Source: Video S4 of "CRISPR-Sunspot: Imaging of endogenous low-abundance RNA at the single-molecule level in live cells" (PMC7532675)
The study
The authors build a CRISPR-based way to label chosen endogenous mRNAs. Catalytically dead Cas9 (dCas9), carrying 24 copies of a peptide tag, is directed to an mRNA by guide RNAs plus a short DNA oligonucleotide (PAMmer). An antibody fragment fused to green fluorescent protein (scFv-sfGFP) binds the tags.

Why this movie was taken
To film the label over time in live human U2OS cells. HBG1, rarely expressed in U2OS, is switched on in this line by a promoter-targeting guide and the activator VP64 fused to scFv-sfGFP. Cells also received guides and PAMmer against HBG1 mRNA; Video S3 is the non-targeting control. The single grey channel should be sfGFP; unbound scFv-sfGFP also fluoresces, and both proteins carry nuclear localization signals. Spinning disk confocal, 60x oil objective, 37 °C. Printed clock 0 to 100 s; the paper states 1 s per frame for tracking, but the file has 92 frames, so the exact interval is unsure. Scale bar 20 µm.

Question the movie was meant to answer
Where is the labelled signal in the cell, and does it change position over time, and if so how?

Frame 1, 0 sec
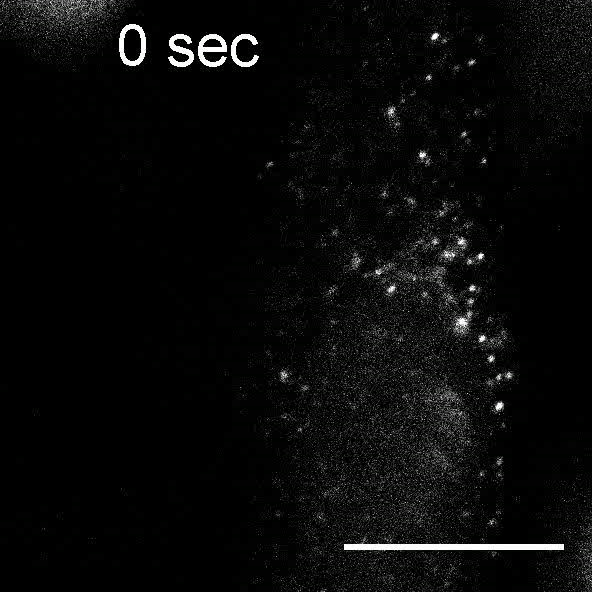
This human osteosarcoma cell has been made to transcribe HBG1, a fetal globin gene it rarely uses, through VP64 recruited to the promoter. The mRNA is normally spliced and exported through nuclear pores to the cytoplasm, where it diffuses, engages ribosomes, may ride motors along microtubules, and eventually decays. Here dCas9, guided to the transcript with a PAMmer, should gather up to 24 scFv-sfGFP molecules, turning an mRNA into a bright point above the unbound pool. The movie asks where such points lie and whether they wander, stay tethered or travel directionally.

At the start, the label is mostly in discrete puncta outside a large, faintly fluorescent oval, probably the nucleus, where nuclear localization signals would concentrate free scFv-sfGFP. Its label is diffuse, with a broad patch about twice as bright near one edge. Puncta crowd the cytoplasm at one nuclear end and along one flank, with others scattered farther out, so the distribution is uneven and largely perinuclear or cytoplasmic. That fits exported mRNA, but position alone does not prove identity: some spots are bright and broad enough to be clusters of several mRNAs, probe aggregates or autofluorescent lysosomes. No compact nuclear spot marks a transcription site in this optical plane. One frame cannot reveal motion.

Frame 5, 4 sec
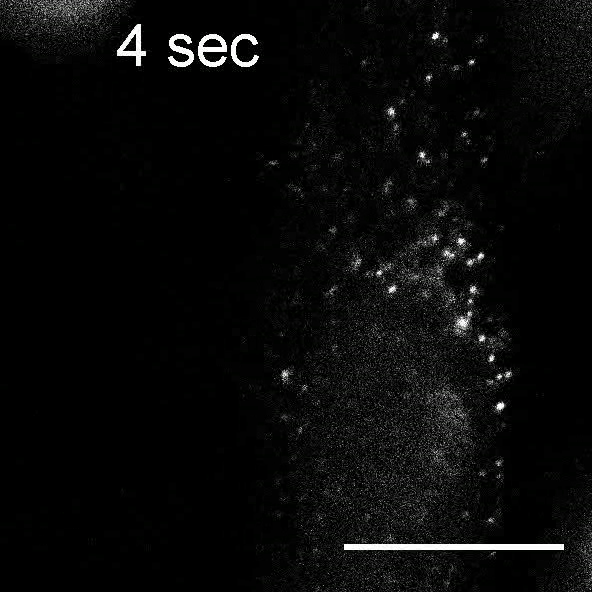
Most labelled particles are held nearly in place over these four seconds. The bright puncta along the nuclear flank, at the nuclear end and farther out in the cytoplasm keep their positions and spacing to within roughly 0.2 µm. Single β-actin mRNAs in fibroblasts diffuse at about 0.1–0.4 µm²/s (PMC4764586), which would carry them a micrometre or more in this time, so these particles are probably tethered to cytoskeleton or an organelle, or are large, crowded assemblies. Anchoring to endoplasmic reticulum through a nascent chain, which holds NOTCH2 mRNA nearly static around the nucleus in U2OS cells (PMC12700784), is less expected for globin, a cytosolic protein without a signal peptide. Stationary aggregates or slow lysosomes would look similar, and fast single mRNAs could blur into the faint background, so immobility does not establish identity.

One weak punctum near the cell's lateral edge shifts inward by about 0.3 µm, mostly late in the interval. That is too short and faint a step to separate motor transport from local jiggling. Nuclear fluorescence stays diffuse, with no visible release of a particle into the cytoplasm.

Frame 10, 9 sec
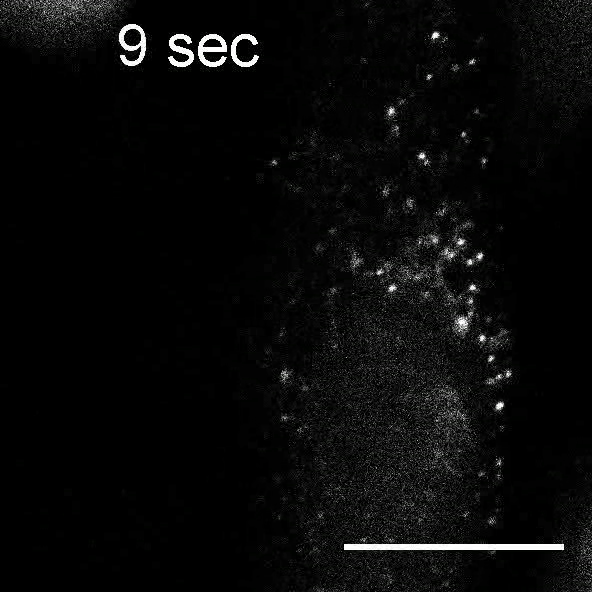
Most labelled particles remain held in place, which strengthens the case for tethering or crowding over free diffusion. Puncta along the nuclear flank and farther out in the cytoplasm again shift by no more than about 0.2 µm. Over nine seconds, that implies an apparent diffusion coefficient of only about 0.001 µm²/s, far below typical values for free mRNPs. The particle at the lateral edge finishes its inward step, adding about 0.15–0.2 µm by 6 s, and then stays put to 9 s. One short step that ends in a hold fits slack in a tether better than the start of a sustained motor run.

One weaker, elongated particle beyond the nuclear end becomes compact as its centre shifts about 0.5 µm toward the nucleus, mostly in the last two seconds. It could be a short tug along a filament, or two unresolved particles changing in brightness.

Within the nucleus, the broad brighter patch persists on one side, possibly a nucleolus, where fluorescent dCas9 fusions often accumulate in other work (PMC10831063). It does not resemble a compact transcription site.

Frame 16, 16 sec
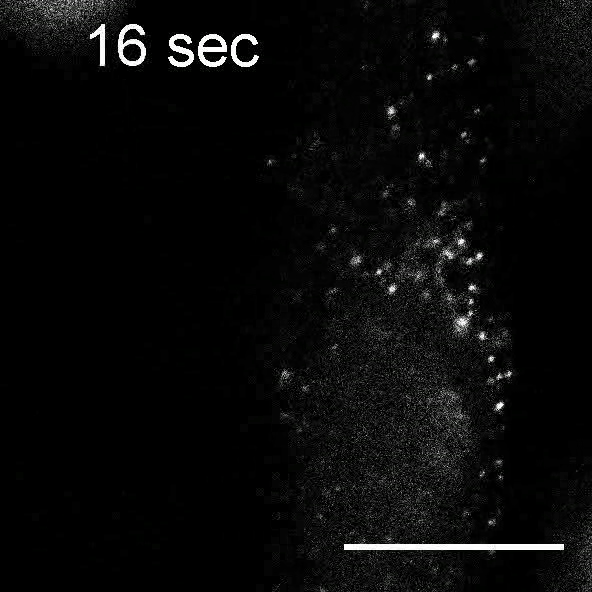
Most of the labelled particles are still confined rather than travelling. Puncta beside the nucleus and farther out in the cytoplasm keep their arrangement, generally within 0.2–0.25 µm over seven seconds, as expected for tethered or crowded assemblies.

The particle at the lateral edge is the clearest mover, and it traces a small loop. It holds until about 11 s, slips roughly 0.35 µm along the margin away from the level of the nucleus by 13 s, dimming on the way, and then swings back and outward to end about 0.35 µm nearer the cell's edge, close to where it began the movie. A loop that comes back on itself favours wandering inside a small cage or on a flexing tether, although brief bidirectional motor pulls remain possible.

Beyond the nuclear end, an elongated weak spot condenses into a brighter point without clear net travel, probably through a small move into focus or less motion during the exposure.

Within the perinuclear cluster, several puncta and a faint arc of label border a dark area about 2–3 µm wide. This could be a vacuole or other organelle that excludes the probe and limits where particles can go. Nuclear label is essentially unchanged, with no visible export.

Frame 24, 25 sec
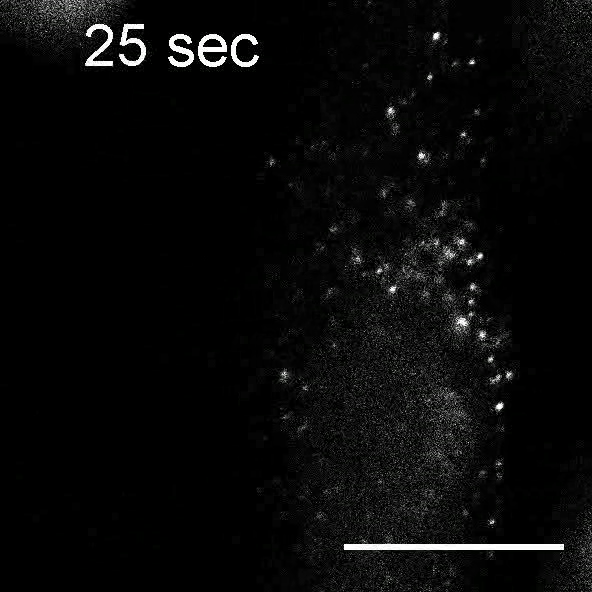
Most labelled particles remain caged, and the cage barely widens. Over these nine seconds, bright puncta beside the nucleus and farther out in the cytoplasm mostly shift by 0.2 µm or less, no more than they did over four seconds earlier. Free diffusion should spread them farther with longer waits, so tethering or crowding fits better. Localization error contributes to these small shifts, so my earlier 0.001 µm²/s is best read as an upper bound.

The lateral-edge particle creeps about 0.25 µm along the margin toward the level of the nucleus until 20–22 s, then returns by roughly the same distance, partly inward. This further reversal makes a flexible tether or small cage likelier than sustained motor transport. Low along the nuclear flank, two weak spots end only about 0.2 µm closer together, no more than the usual wandering.

The arc bordering the dark perinuclear area becomes harder to follow while nearby puncta hold and the dark area itself remains, so the arc may be a mobile or out-of-focus structure beside a more stable organelle. Nuclear label is unchanged.

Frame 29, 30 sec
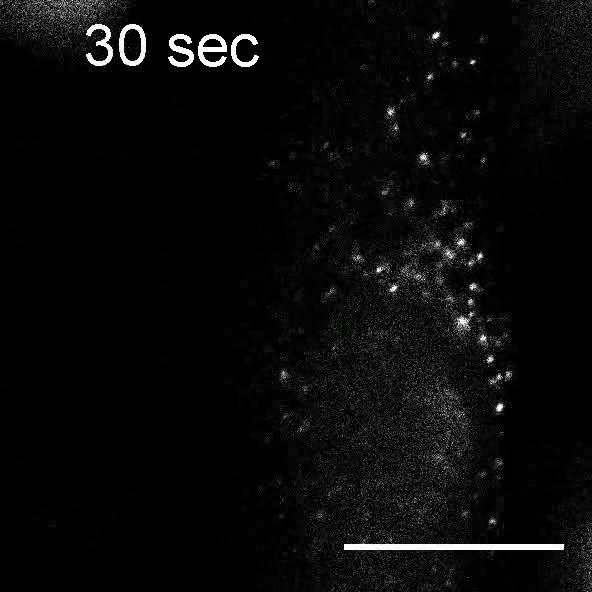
The labelled particles remain mostly caged, and these five seconds bring no sustained run of the kind a motor would produce. The brightest puncta beside the nucleus and farther out in the cytoplasm still sit within about 0.2 µm of where they were, so whatever holds them, whether ribosome or cytoskeletal attachment or sheer crowding, has not let go.

One punctum on the upper nuclear flank slips roughly 0.3–0.4 µm along the row toward its neighbour, mostly near the end. A single short step like this fits a loose tether as well as a brief motor pull.

The lateral-edge particle barely moves but dims from about 28 s. Bright puncta elsewhere do not fade comparably, so general bleaching is an unlikely cause; it has probably drifted partly out of the focal plane, meaning its cage also extends in depth. Probe loss or mRNA decay could also dim it, but nothing here singles those out. Nuclear label is unchanged, with no visible export.

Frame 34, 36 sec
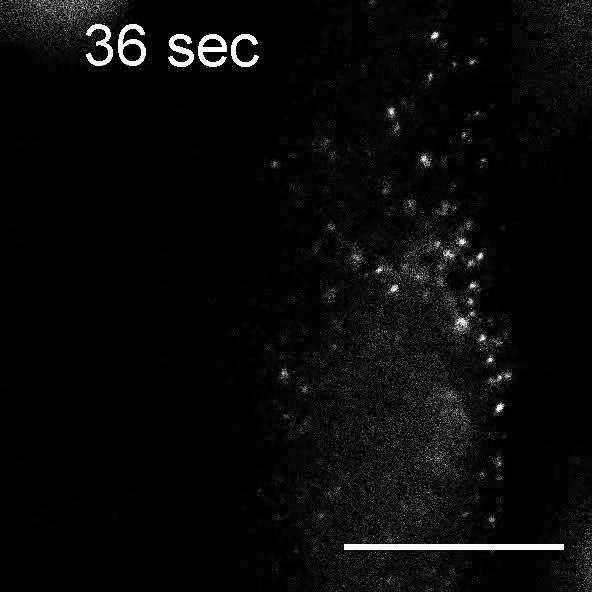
The labelled particles stay caged for another six seconds, and most changes are in brightness, not position. The brightest puncta along the nuclear flank and beyond the nuclear end remain within about 0.2 µm of where they were, with none starting a directed run.

The weak particle at the cell's lateral edge brightens again, most clearly by 34–35 s, but not where it faded: it slides about 0.2 µm farther inward by 33 s and reappears roughly 0.3 µm from its last bright position at 28–29 s. Its recovery weakens mRNA decay or lasting probe loss as the reason it dimmed. Dimming that coincides with a shift favours a particle moving during the exposure or bobbing through the focal plane on a flexible tether, though fluctuating sfGFP signal or image noise could contribute. Another faint punctum, between this edge and the nuclear end, also brightens from about 34 s with little lateral shift, probably by vertical wandering. A weak streak beside it persists; it could be label along a filament or organelle edge, but is too faint to identify. Nuclear label stays diffuse, with no visible export.

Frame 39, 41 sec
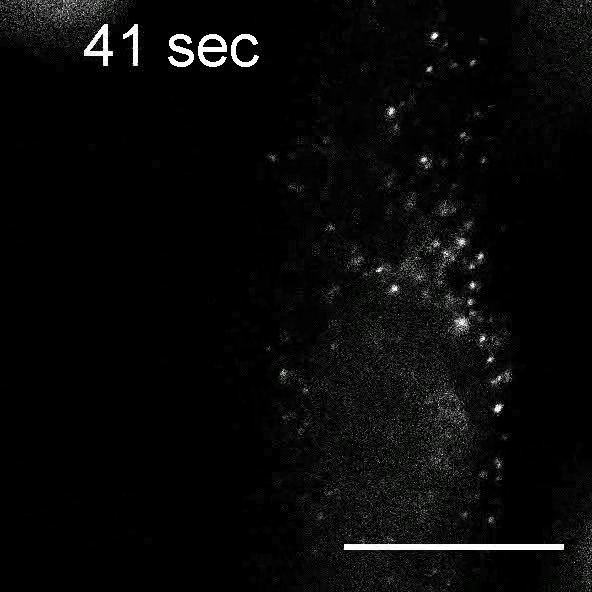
Three labelled particles now slip outward together while most others stay held, so confinement is not uniform. Beyond the nuclear end, a punctum in the outer cytoplasm moves about 0.7 µm away from the nucleus, in small same-direction steps from about 36–37 s. A weaker punctum just beyond the perinuclear cluster does the same, about 0.7 µm over the same seconds, dimming as it goes. The lateral-edge particle shifts about 0.6 µm along the margin, also away from the level of the nucleus, mostly between 37 and 41 s. Bright neighbours stay within about 0.1 µm, so the cell or stage has not simply drifted.

The three lie some 10–16 µm apart yet share onset, direction and a rate of about 0.15 µm/s. That could mean a moving part of the cytoskeleton or organelle network pulls on all of them, though coincidence is possible with so few. The rate is well below the 1.3 µm/s of directed MAP1B mRNA runs in U2OS cells (PMC12700784), so an ordinary motor run is unlikely; slow or interrupted transport, or chance diffusive steps, remain possible. The lateral-edge particle exceeds its earlier range, so my small fixed cage was too restrictive; its anchor may have moved. Nuclear label remains diffuse.

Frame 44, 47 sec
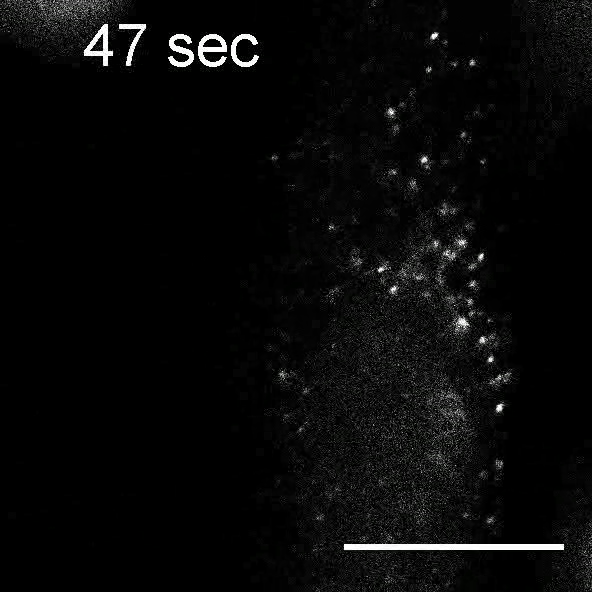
Two weak labelled particles now travel outward while the bright population stays held, so a mobile minority exists alongside the tethered majority. Just beyond the perinuclear cluster, the weak punctum that began to slip earlier speeds up between 42 and 45 s and ends about 1.1 µm farther from the nucleus, sharper again once it stops. Its neighbour, still until 41 s, becomes dim and drawn out along its path at 42–45 s and is compact again by 47 s about 1.8 µm outward. Bright neighbours move 0.2 µm or less, ruling out whole-cell drift. Shared direction and a drawn-out passage between two compact states suggest a brief motor-driven move or a pull by a moving organelle. At up to about 0.6 µm/s these are the fastest shifts so far, but both spots are dim in transit, so diffusion, or one spot fading as another enters focus, remains possible.

The lateral-edge particle does not continue outward; it holds, then creeps about 0.2 µm inward, fitting a displaced tether better than a sustained run. A weak patch near it fades after 42 s, probably leaving focus. The arc bordering the dark perinuclear area is clearer again, supporting a persistent organelle that excludes label. Nuclear label remains diffuse.

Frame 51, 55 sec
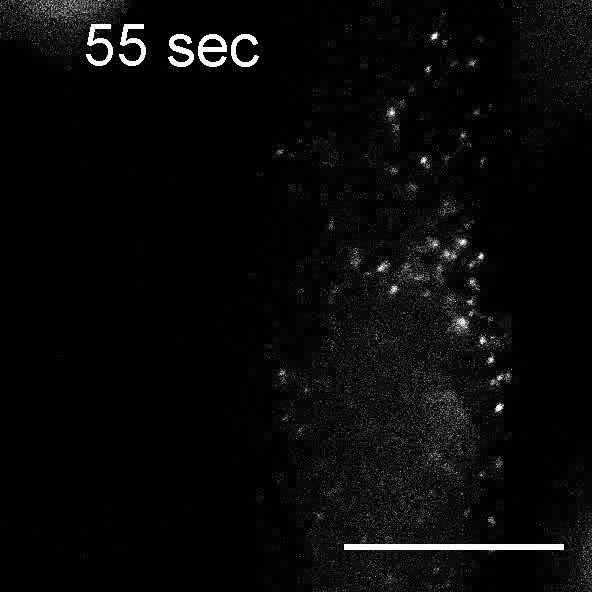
The labelled particles are still mostly caged, but the one at the cell's lateral edge makes its most abrupt move so far. It stays within about 0.1 µm until 52 s, looks elongated and dim at 53 s as it moves, and ends about 0.7 µm away by 55 s. It travels along the cell margin and inward, not back over its earlier path. A pause followed by a jump suggests an anchor slipping or a brief motor pull, perhaps on a filament near the margin, though one jump cannot separate these from a released particle diffusing to a new hold.

The two weak puncta beyond the perinuclear cluster stop advancing by about 49 s and then behave differently. One holds where it stopped; the other slips back roughly 0.4 µm toward the nucleus by 55 s, still well outward of where it began. A stop followed by partial recoil is what a stretched tether or a paused cargo would do, and it argues against a sustained run. On the nuclear flank, a row that blurs at times again resolves into two or three close puncta, supporting crowded particles there rather than one rod-like body. Nuclear label remains diffuse.

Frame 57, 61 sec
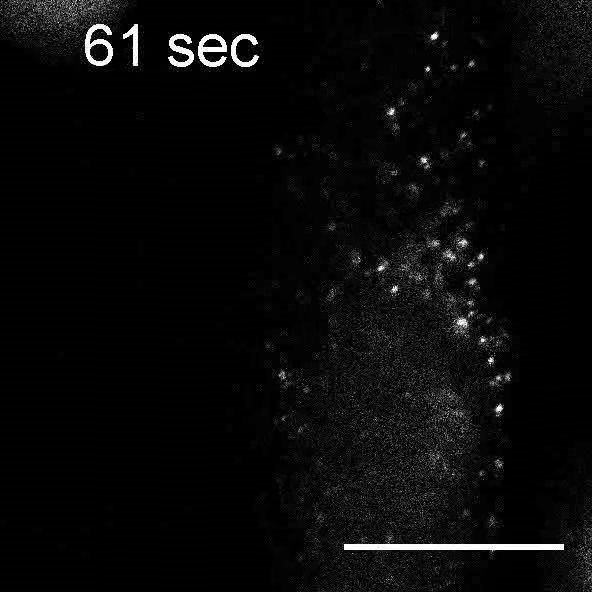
The labelled particles return to an almost fully held state, and the one that jumped along the cell's lateral margin does not keep going. It stays within about 0.15 µm of its new site for all six seconds. A particle set free by that jump should have wandered on, so it was more likely caught again, perhaps by the cytoskeleton or endoplasmic reticulum, or its original anchor slipped and stopped. A brief motor pull that ended in a pause also fits, but there is no sustained run.

The bright puncta along the nuclear flank and in the outer cytoplasm hold to about 0.2 µm or less, as before. A few weak ones change mainly in sharpness: one in the cytoplasm beyond the nuclear end spreads and dims while its bright neighbour stays crisp, so a small move in depth is likelier than bleaching, though probe loss is possible. Nuclear label remains diffuse, with no visible export.

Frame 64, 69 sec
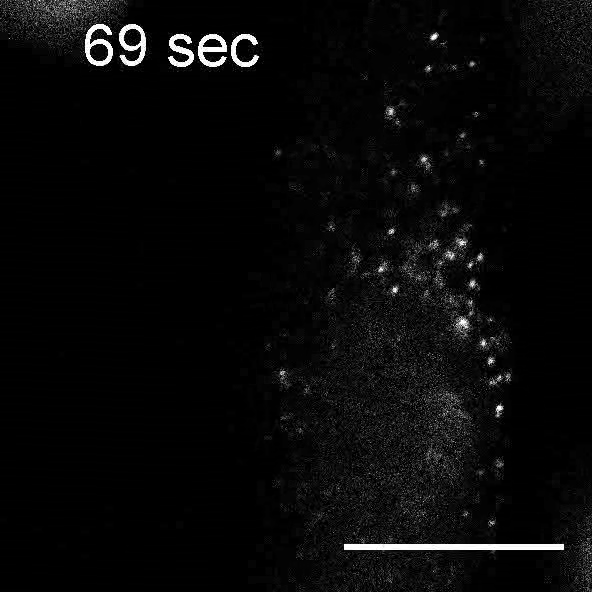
The labelled population stays held, and the main event is a particle joining the visible set rather than one travelling across it. A punctum emerges just beyond the perinuclear cluster, where no comparable spot stood at 61 s: it is faint at 63–64 s, brightens over about four seconds to a plateau by 67–68 s, and stays nearly in place throughout. An off-nucleus arrival suggests an existing labelled particle rising or sinking into the focal plane and being held there, or a mobile one that was caught. A ramp of a few seconds would also be compatible with more scFv-sfGFP gathering on an mRNA already in place, and the movie cannot separate these.

The lateral-edge particle shifts under about 0.2 µm in these eight seconds, so its hold at the new site now spans about 14 s and recapture looks firmer. Bright puncta along the nuclear flank and in the outer cytoplasm mostly move about 0.25 µm or less, while a weak one in the outer cytoplasm ends about 0.5 µm outward. Two weak ones low on the flank become more compact, again fitting small movements in depth. Nuclear label remains diffuse, with no visible export.

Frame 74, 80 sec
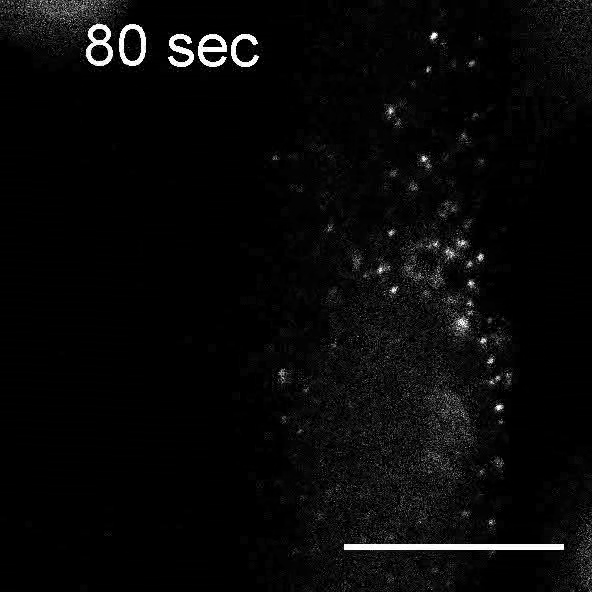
Most labelled particles stay caged, but the one at the cell's lateral edge creeps steadily, so its hold is not as fixed as I suggested after its jump. It moves about 0.5–0.6 µm along the margin toward the level of the nucleus, in small same-direction steps spread across the 11 seconds. At roughly 0.05 µm/s this is far slower than typical motor runs. It suggests a particle still attached to something that is itself moving, such as flowing actin or a shifting organelle, although biased wandering remains possible. Bright neighbours hold to about 0.2 µm or less, so whole-cell drift does not explain it.

In the perinuclear cluster, label outlines a second, smaller dark centre, about 1.5–2 µm across, next to the larger dark area I noted earlier. It reads as a ring at 77–80 s, but the hollow itself has been there since the start, so nothing new is assembling. Two lasting hollows strengthen the idea of organelles that exclude label and carry some at their border, and keep lysosomal or vesicle-associated signal a live alternative to free mRNPs for some of the label there. Nuclear label remains diffuse.

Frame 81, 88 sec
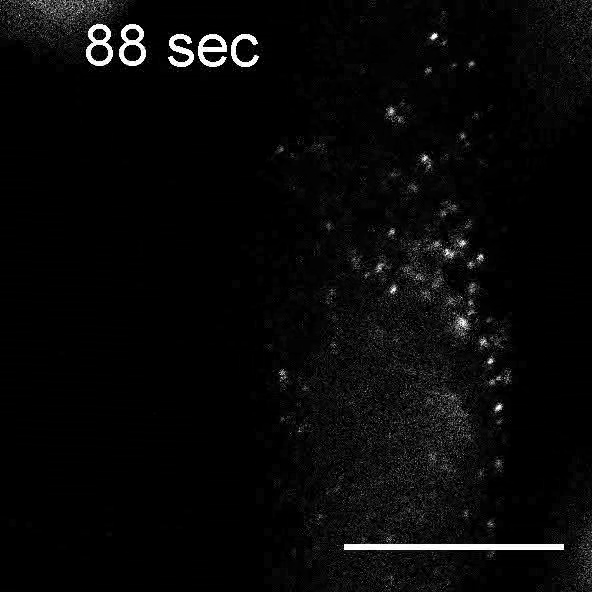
The labelled particle at the cell's lateral edge reverses again, in a jump rather than a creep. It eases about 0.25 µm outward by 82 s, then between 83 and 85 s crosses roughly 0.9 µm, farther from the level of the nucleus and inward. It is faint and drawn out along that path at 84–85 s and moves less than 0.2 µm afterward. This more than undoes its earlier slow drift, so steady actin flow, which I suggested at 80 s, now looks less likely. It also repeats the size and direction of its jump at 52–55 s, as if it were using the same track. Repeated hold, jump and hold fits an anchor that slips and catches, or brief motor pulls in opposing directions; a short diffusive release remains possible.

Bright puncta along the nuclear flank and in the outer cytoplasm still hold to about 0.2 µm or less. One between the perinuclear cluster and the flank loses about half its brightness as it shifts 0.3 µm, probably moving partly out of focus. The ring-like outline in the cluster fades while its dark centre remains, so the hollow is more secure than the label at its border. Nuclear label remains diffuse, with no visible export.

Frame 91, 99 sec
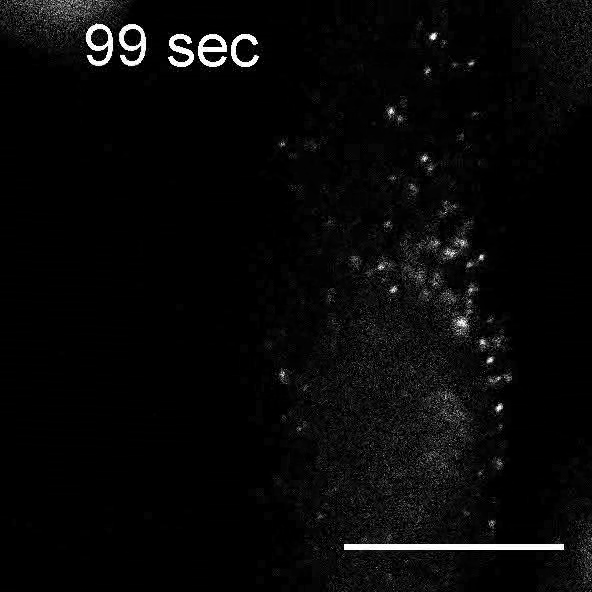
Two weaker labelled particles shift while the bright majority stays caged, so the split between a held population and a few intermittent movers lasts to the end. The particle at the cell's lateral edge creeps about 0.5–0.6 µm farther from the level of the nucleus and slightly inward, in small steps mostly before 95 s. This continues its last jump and opposes its earlier slow drift. My "hold, jump and hold" was therefore too simple: its anchor seems to move both ways, perhaps a shifting organelle or filament, though biased wandering could look similar.

Just beyond the perinuclear cluster, a punctum ends dimmer and roughly 0.7 µm outward, while the bright one between it and the nucleus stays fixed. A short pull and local diffusion both fit.

No particle sustains a fast run and nuclear label remains diffuse. Over about 100 s, the label is mainly cytoplasmic, clustered around the nucleus and largely confined. This is compatible with tethered HBG1 mRNPs, but motion alone cannot exclude aggregates or vesicle-associated label.

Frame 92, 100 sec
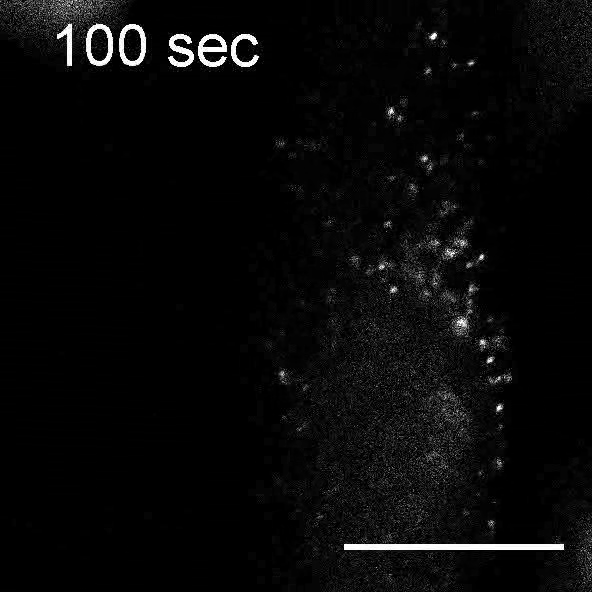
The labelled particles do not visibly change state in this last second. The bright puncta along the nuclear flank, in the perinuclear cluster and in the outer cytoplasm keep their positions and spacing, so whatever holds them is still holding. The particle at the cell's lateral edge, the most mobile of the set, spreads and dims with a shift of only about 0.1 µm. A single-frame change like this is no larger than its usual flicker, so it could be a slight move in depth, motion during the exposure or noise, and it does not count as a new step or as probe loss.

Nuclear label stays diffuse, with no visible export. One second is too short to test confinement further, so the picture of a mostly held cytoplasmic population with a few intermittent movers stands. The non-targeting control cell (Video S3) shows a brightly labelled nucleus and no cytoplasmic puncta, so the puncta here probably depend on the HBG1 guides, PAMmer or gene activation; their motion does not identify them as HBG1 mRNPs.

